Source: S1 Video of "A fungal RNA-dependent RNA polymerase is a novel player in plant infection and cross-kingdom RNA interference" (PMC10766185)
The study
The authors delete the RNA-dependent RNA polymerase gene BcRDR1 in B. cinerea and test its role in infection and in cross-kingdom RNA interference, in which fungal small RNAs enter plant cells and silence host genes.

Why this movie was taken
To follow cross-kingdom RNAi in living leaves. Transgenic Arabidopsis thaliana seedlings carry a "switch-on" reporter: the RNA endonuclease Csy4 represses GFP, and Csy4 carries target sites for the fungal small RNAs Bc-sRNA3.1 and Bc-sRNA3.2, so GFP (green) is designed to come on if these silence Csy4. The fungus itself is not labelled. Left: leaf inoculated with wild-type B. cinerea; right: leaf inoculated with knockout mutant bcrdr1 #2. A 5 µl spore drop was placed at the leaf centre. Fluorescence microscopy, one image every 22.5 min for 45 h; the printed clock (h:min after inoculation) runs from 06:00 to 51:00. Scale bar probably 1 mm (given for the related figure, not for the movie); the two bars differ in length, so the magnifications differ.

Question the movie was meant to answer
How does reporter GFP signal behave over time and across the leaf with each fungal strain?

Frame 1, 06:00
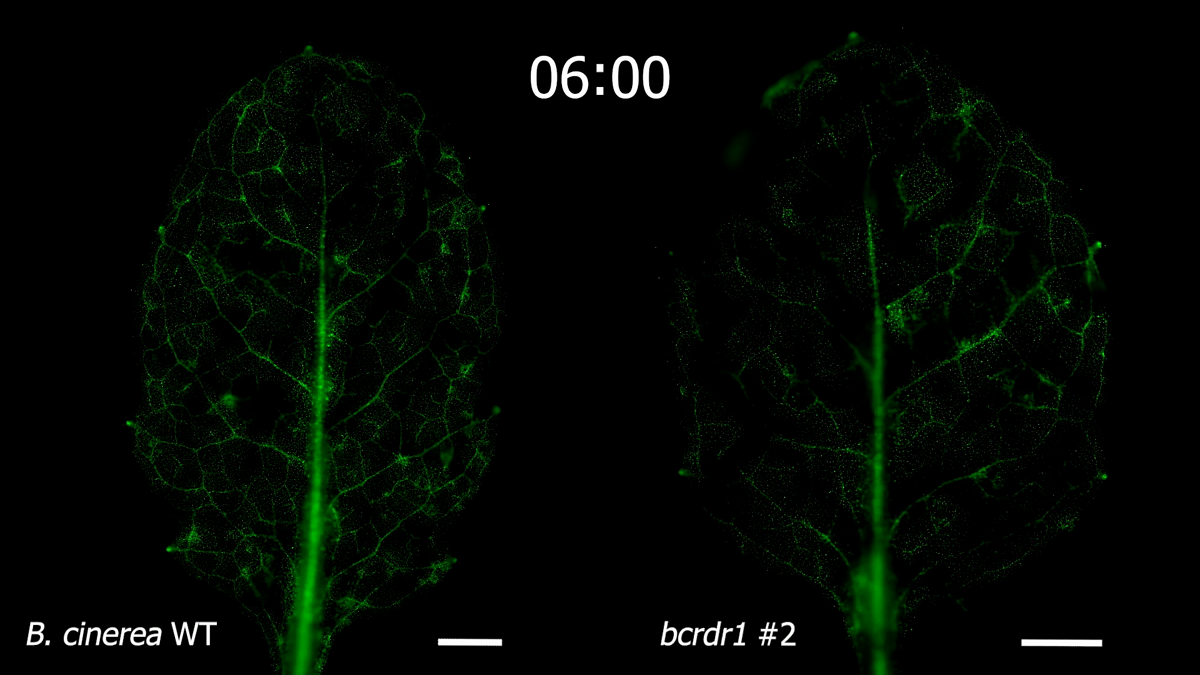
Each Arabidopsis leaf acts as a living sensor for fungal RNA. In its cells, the endonuclease Csy4 cuts the GFP transcript and keeps GFP low. If Botrytis delivers Bc-sRNA3.1 or Bc-sRNA3.2, these can load into the plant's Argonaute machinery (AGO1, from other work) and silence Csy4, so that GFP accumulates. The signal would lag behind delivery, because existing Csy4 must decline and new GFP must be made and mature. RNA-dependent RNA polymerases copy RNA into double strands that Dicer-like enzymes can cut into small RNAs; the mutant tests whether BcRDR1 is needed for this effect.

At 6 h both leaves appear to be near their starting state. The midrib and petiole are brightest, the finer veins form a fainter network, and the tips of the marginal teeth, where hydathodes lie, stand out as small spots. Between the veins, the lamina is mostly dark with scattered puncta, perhaps stomata or other single cells. This pattern follows leaf anatomy with either strain and forms no zone around the central inoculation site, so it is probably incomplete repression plus autofluorescence of vascular walls. The unlabelled spores are probably just germinating and penetrating. Uneven focus and differing magnification make each leaf its own best baseline.

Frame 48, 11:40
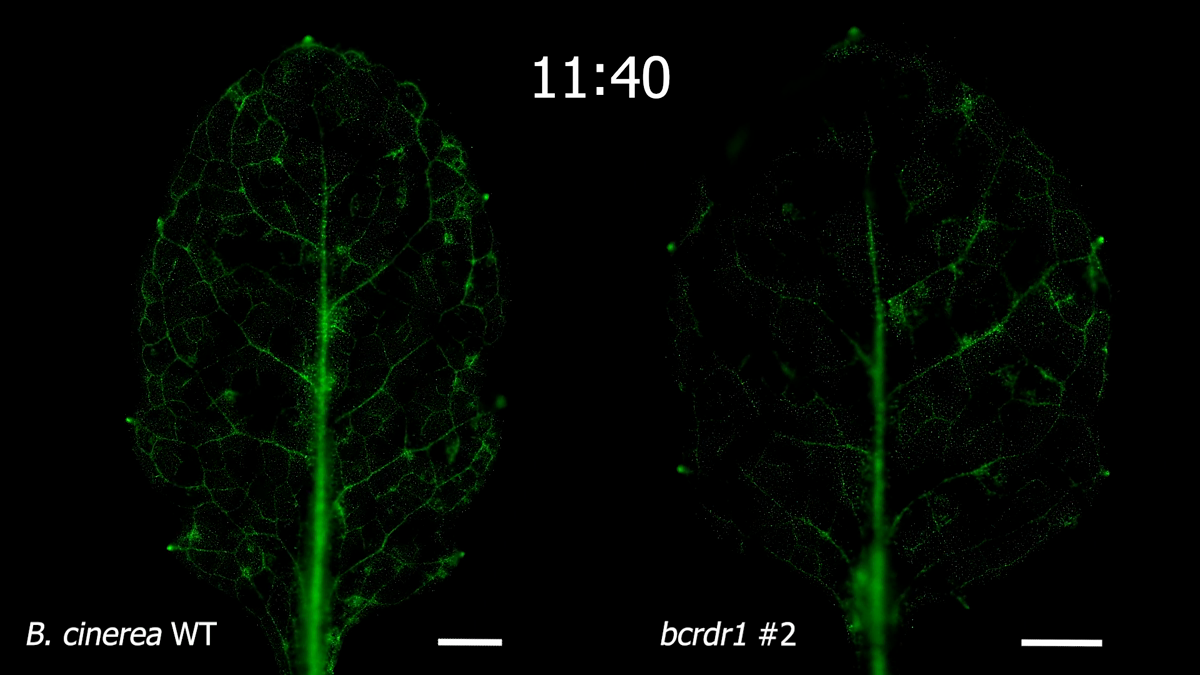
Both leaves dim slightly and then start to brighten, so the reporter does not yet tell the two fungal strains apart. Signal bottoms out at about 07:30 to 09:00, and by 11:40 each leaf stands roughly 16 to 18% above its own low. The bcrdr1 leaf dipped further, by about a fifth, so it still lies below its 06:00 level while the leaf with wild-type Botrytis has passed it. In the wild-type-infected leaf, the midrib, the cells beside it, the marginal veins and some tooth tips strengthen together. In the bcrdr1 leaf, the veins recover while many laminar puncta stay weaker.

A shared rise that starts at centre and margin together, while the fungus is probably penetrating its first epidermal cells, fits poorly with small RNAs acting only beneath the drop. A leaf-wide change in reporter leakiness, handling stress or autofluorescence is likelier this early. The first dip could be bleaching or focus.

The leaves also expand: the vein network spreads evenly, by about 4% in area under wild-type Botrytis and 1% under bcrdr1. Growing leaf cells would do this, though a flattening leaf could too.

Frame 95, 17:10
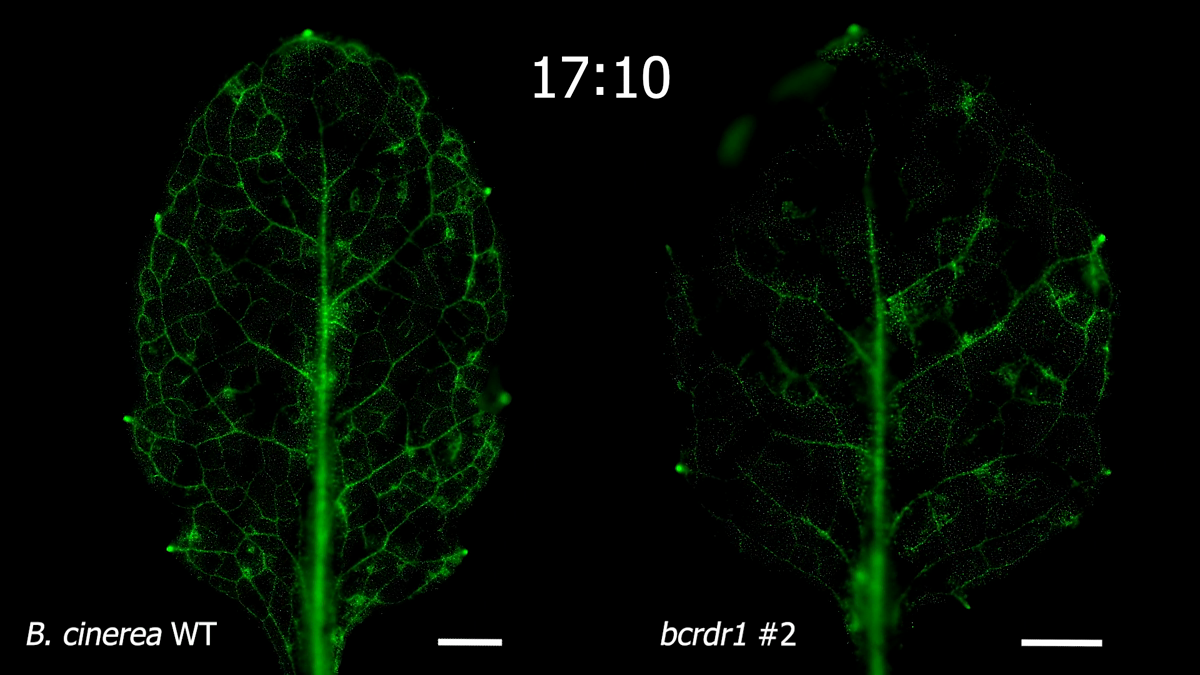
Both leaves raise their reporter signal slowly and without a jump, and by a similar factor: about 1.5-fold from 11:40 to 17:10 under wild-type Botrytis and about 1.6-fold under bcrdr1. Gradual loss of Csy4 with accumulating stable GFP would look like this, but so would any leaf-wide increase in reporter leakiness or autofluorescence.

In the wild-type-infected leaf, the gain follows cells along existing veins: the closed vein loops toward the margin become more continuous, and puncta beside the central midrib strengthen. No front spreads from the inoculation site. In the bcrdr1 leaf, veins brighten in the centre and outer lamina alike, a vein group beside the midrib emerges and laminar puncta return, while one sector near the tip gains little. The midrib there gains light even when summed across its width, which refocusing alone would hardly produce, so most of this rise is probably real.

A rise shared by both strains cannot yet be credited to BcRDR1-dependent small RNAs. Only the outer veins climb somewhat faster under wild-type Botrytis. Both leaves keep expanding, more slowly than before. Neither shows an obvious central lesion or loss of vein signal.

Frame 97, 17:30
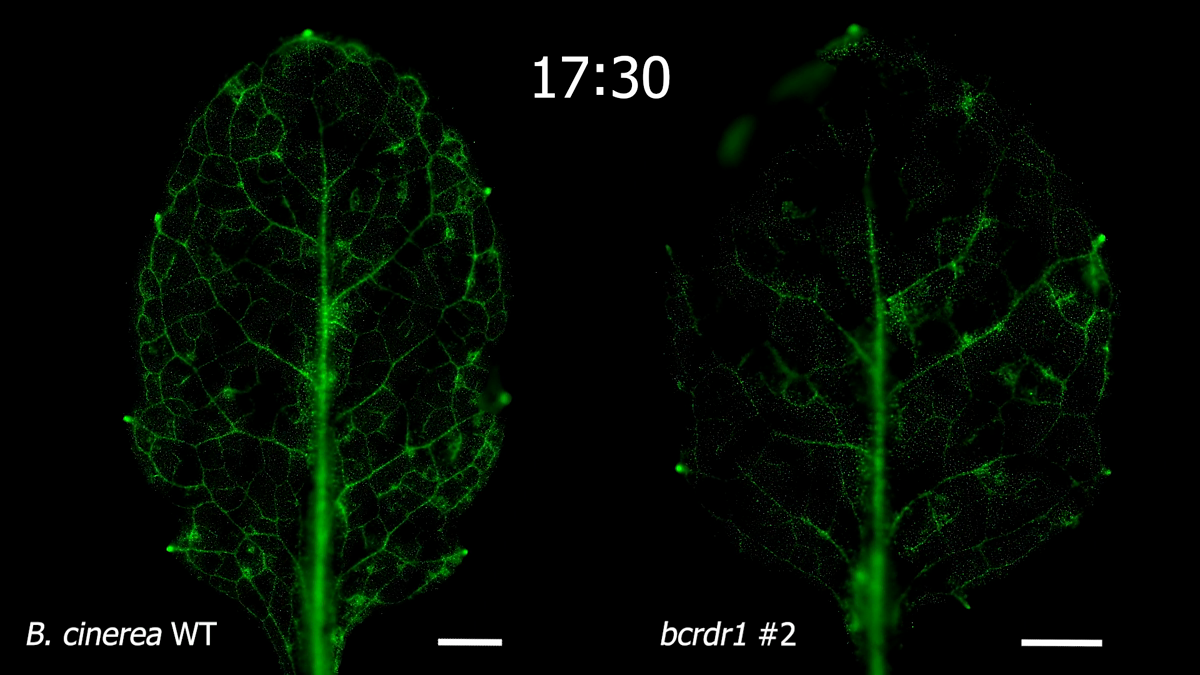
The leaves reveal nothing new over these 20 minutes, because both clock readings show the same exposure. The unchanged midrib, closed vein loops and puncta in the leaf with wild-type Botrytis, and the unchanged veins and puncta in the bcrdr1 leaf, are therefore not evidence that the reporter paused.

The sensor itself would change little in so short a time: Csy4 must be lost before new GFP can be transcribed, translated and matured, so a real gain should build over hours. The interval neither strengthens nor weakens the case for small-RNA delivery by either strain, and says nothing about whether the unlabelled fungus is advancing.

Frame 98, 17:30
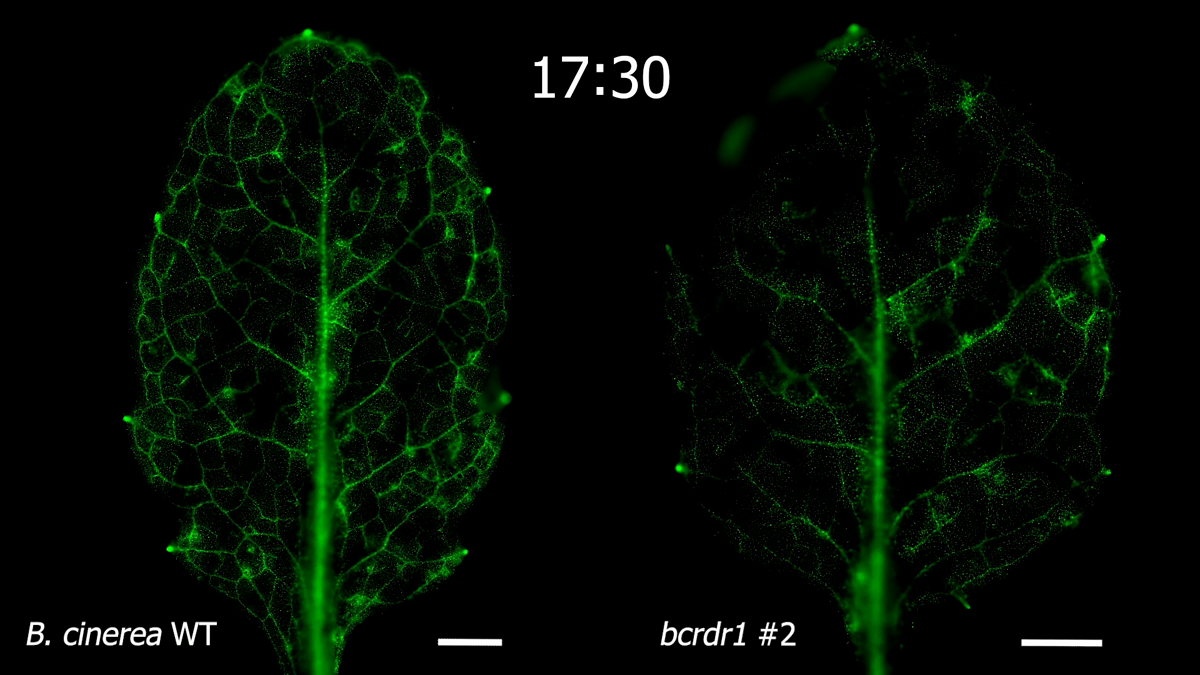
Both leaves take a small upward step that lasts: total signal rises about 9% in the wild-type-infected leaf and about 5% in the bcrdr1 leaf, and neither falls back afterwards. In the wild-type-infected leaf, the gain is strongest in the outer lamina and along the marginal vein loops, and weak at the midrib. In the bcrdr1 leaf, veins and puncta on both sides of the midrib gain, while a few small areas nearer the tip fade.

One imaging step is too short for Csy4 to decline and this much new GFP to mature. Neighbouring steps are only about 2 to 4%, and the whole leaf shifts at once, so the video encoding is probably releasing faint signal it had held back. The step therefore belongs to the slow rise already under way in both leaves, rather than to flicker or a sudden activation. It still does not separate the two strains.

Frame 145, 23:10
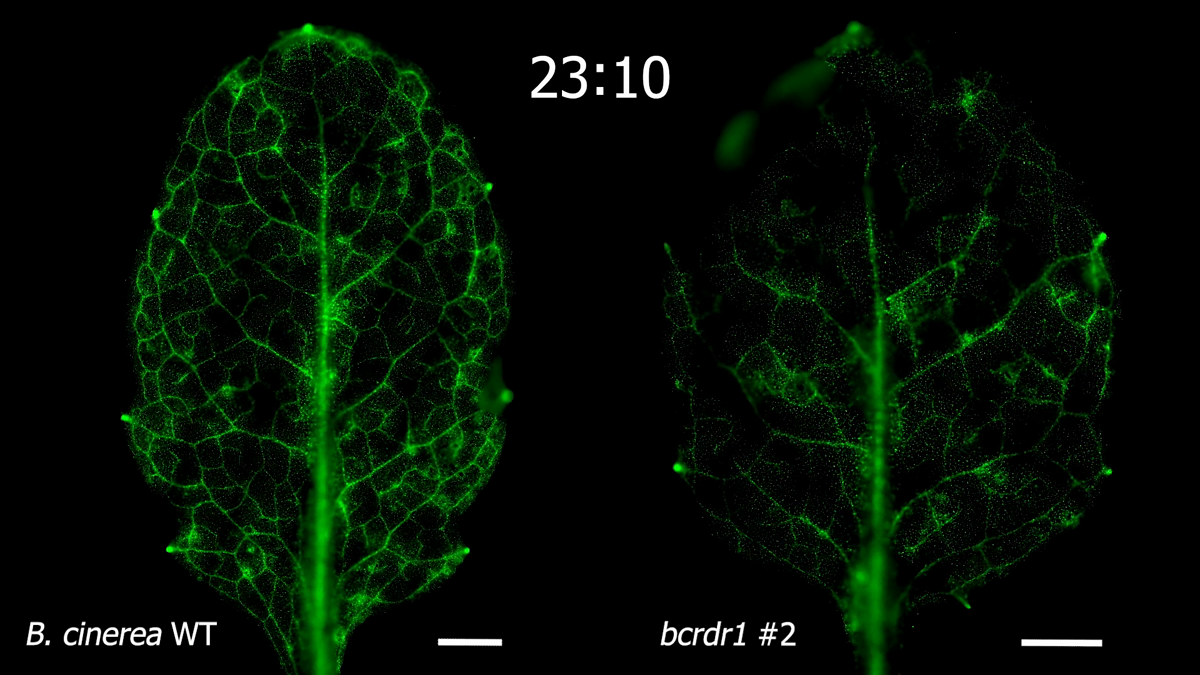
Both leaves keep accumulating reporter signal from 17:30 to 23:10, the wild-type-infected leaf by about 40% and the bcrdr1 leaf by about 30%. Each now stands about 2.6 to 2.8 times above its early low. Slowly lifting Csy4 repression with stable GFP would fit, but much of the rise so far does not need BcRDR1.

The strains begin to differ in where the gain falls. In the wild-type-infected leaf, cells along the marginal vein loops, the tip and the lower lamina gain most, with outer veins up about 60% and veins near the midrib up about 40%. In the bcrdr1 leaf, the lamina beside the midrib gains in strongest proportion, the veins gain 20 to 35%, and the margins lag behind those of the other leaf. Some vein loops there soften, so focus shifts a little, but the midrib's summed light also rises, so blur cannot be the whole cause.

A general change in reporter output or a stress response could be shared by both leaves, with an added wild-type effect at the margin. Leaf expansion is almost complete, at about 8% in area for the wild-type-infected leaf and 3% for the other. Neither leaf shows a spreading dark lesion.

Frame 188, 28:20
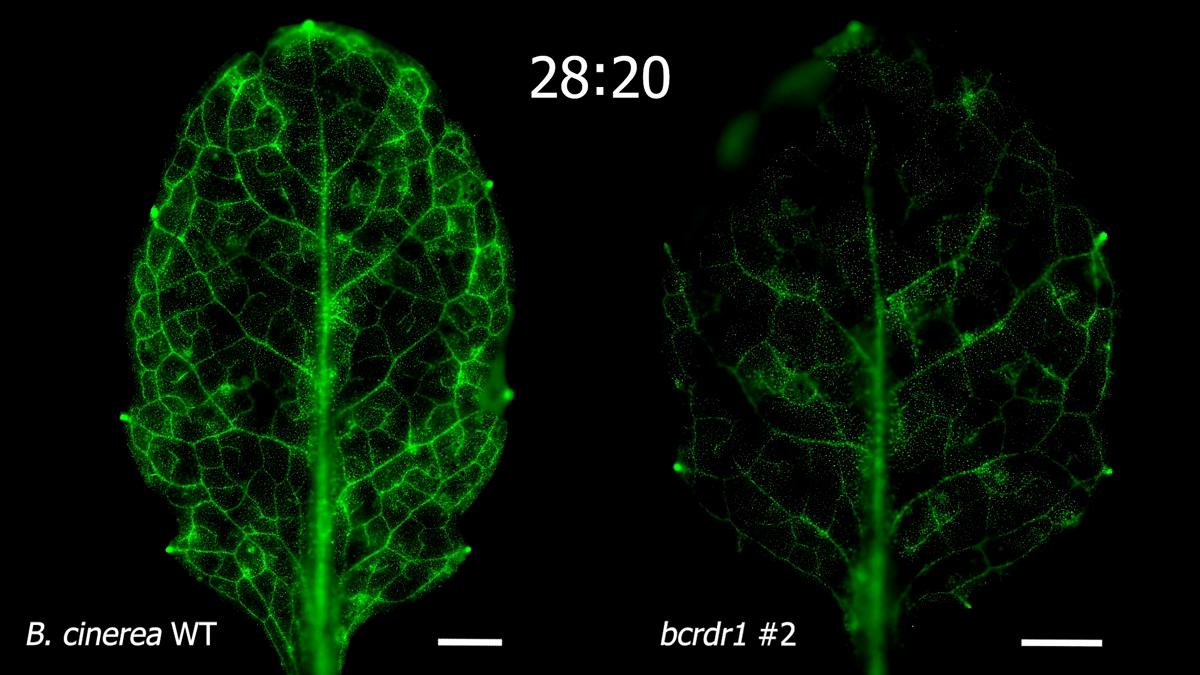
The leaf infected with wild-type Botrytis now speeds up while the bcrdr1 leaf levels off, so the two strains clearly part here. From 23:10 to 28:20 the wild-type-infected leaf gains about 50%, faster after about 25 h, and its response extends beyond the veins. Along both margins and at the tip, the tissue enclosed by the vein loops takes on a diffuse glow, so mesophyll or epidermal cells are probably joining in, as expected if Csy4 is dwindling while GFP builds up. The central lamina between veins also gains, but less. A mobile silencing signal could favour the periphery, but so could GFP leaking from vein cells through plasmodesmata, a leaf-wide stress response or phenolic autofluorescence.

The bcrdr1 leaf keeps the signal it has gained, about two and a half times its early low, but adds nothing; some laminar puncta thin while the veins hold. It has therefore not stayed dark; what it lacks is this second, faster phase. That fits weaker small-RNA delivery without BcRDR1, but this is one leaf each, and slower mutant growth is not excluded. Both leaves have almost stopped expanding, and no spreading lesion is evident.

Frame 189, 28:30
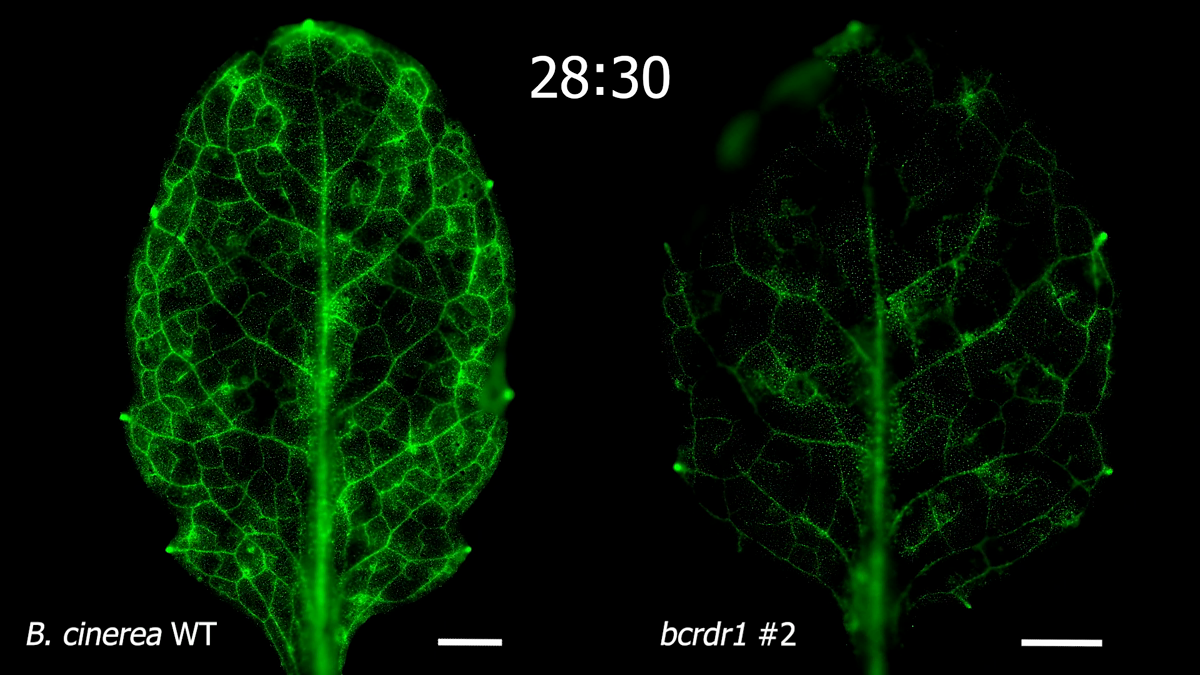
The wild-type-infected leaf takes a lasting step up of about 12%, while the bcrdr1 leaf slips by about 2%. In the leaf with wild-type Botrytis, the step covers the whole lamina and is largest within the marginal vein loops and at the tip, the tissue that was already gaining; no new area lights up. In the bcrdr1 leaf, veins and puncta keep their pattern.

Ten minutes is too short for Csy4 loss to yield this much mature GFP, and the usual step between images is near 2 to 5%. The whole leaf shifts at once and stays there, so the video encoding probably releases signal it had held back. The change belongs to the slow climb, and the opposite shift in the other leaf argues against a shared change in illumination. It cannot tell a mobile silencing signal from a stress response or autofluorescence.

A small dark patch beside the lower midrib of the wild-type-infected leaf keeps its outline. It could be unactivated or damaged tissue, but it is not expanding here.

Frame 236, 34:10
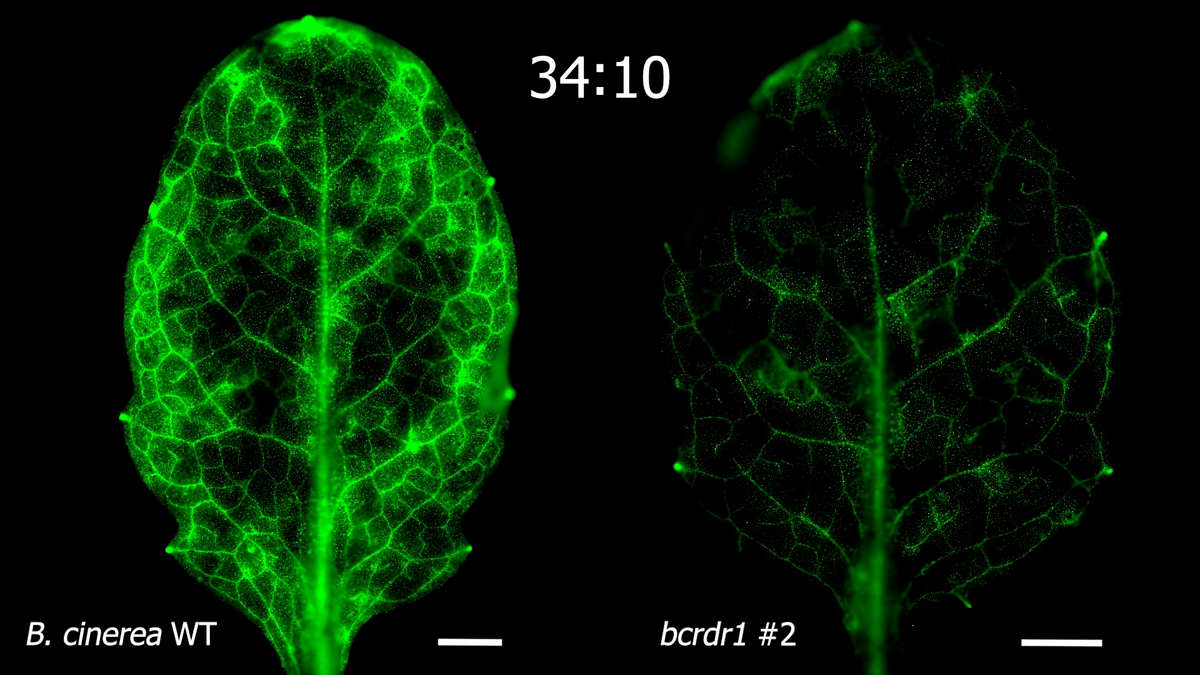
The wild-type-infected leaf keeps accumulating GFP from 28:30 to 34:10, rising by nearly half, and its outer tissue leads. Cells enclosed by the marginal vein loops fill in gradually along both sides, at the tip and in the upper lamina, until many loops glow almost as strongly as their veins. This broad recruitment fits continuing loss of Csy4 in mesophyll or epidermis, although stress-induced autofluorescence could still add to it.

The central lamina stays comparatively dark but also gains, by roughly a third, and the cell cluster beside the central midrib brightens even as it softens in focus. The small dark patch shrinks a little as its edges fill in. Tissue near the drop is therefore still responding rather than visibly failing. A mobile signal remains possible, but no outward front is seen. With a related reporter and downy mildew, activation stayed around the hyphae (PMC7297541), so a margin-weighted rise is not what purely local delivery predicts.

The bcrdr1 leaf holds its earlier, smaller gain without adding to it. Its tip margin sharpens late, probably as the curled edge moves into focus. The widening contrast is consistent with weaker delivery without BcRDR1 but also with slower infection.

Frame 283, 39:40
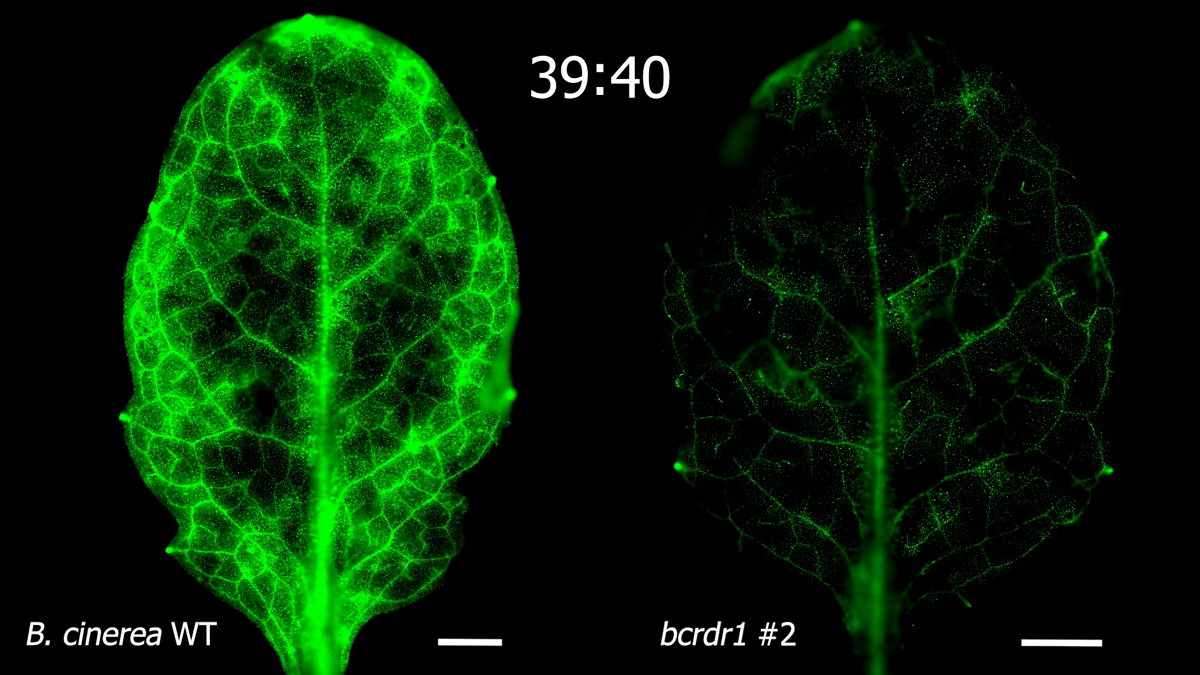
The wild-type-infected leaf keeps gaining reporter signal while a stretch of its lower margin goes dark, the first clear local loss. The gain now moves inward: the outer veins nearly level off, partly because they saturate the image, while the central lamina, though still dimmest, rises fastest in proportion, by about a third to a half. The dark patch beside the midrib shrinks by almost half as surrounding cells fill in, consistent with Csy4 continuing to dwindle there too.

On one side near the leaf base, the margin becomes ragged from about 34 h and its tooth fades from about 36 h until it disappears. Darkening takes out the tissue between veins and in one place halts along a vein, which becomes the new edge. The veins behind it do not shift, so curling is a poor explanation. Cells there are more likely dying and losing GFP, which would fit necrotroph damage; the loss lies away from the inoculation site, and with the fungus unlabelled its cause stays open.

The bcrdr1 leaf declines slightly, by about a tenth, but still holds about twice its early low. Its curled tip blurs and sharpens again, which is focus. Its modest signal still fits reduced delivery or slower infection.

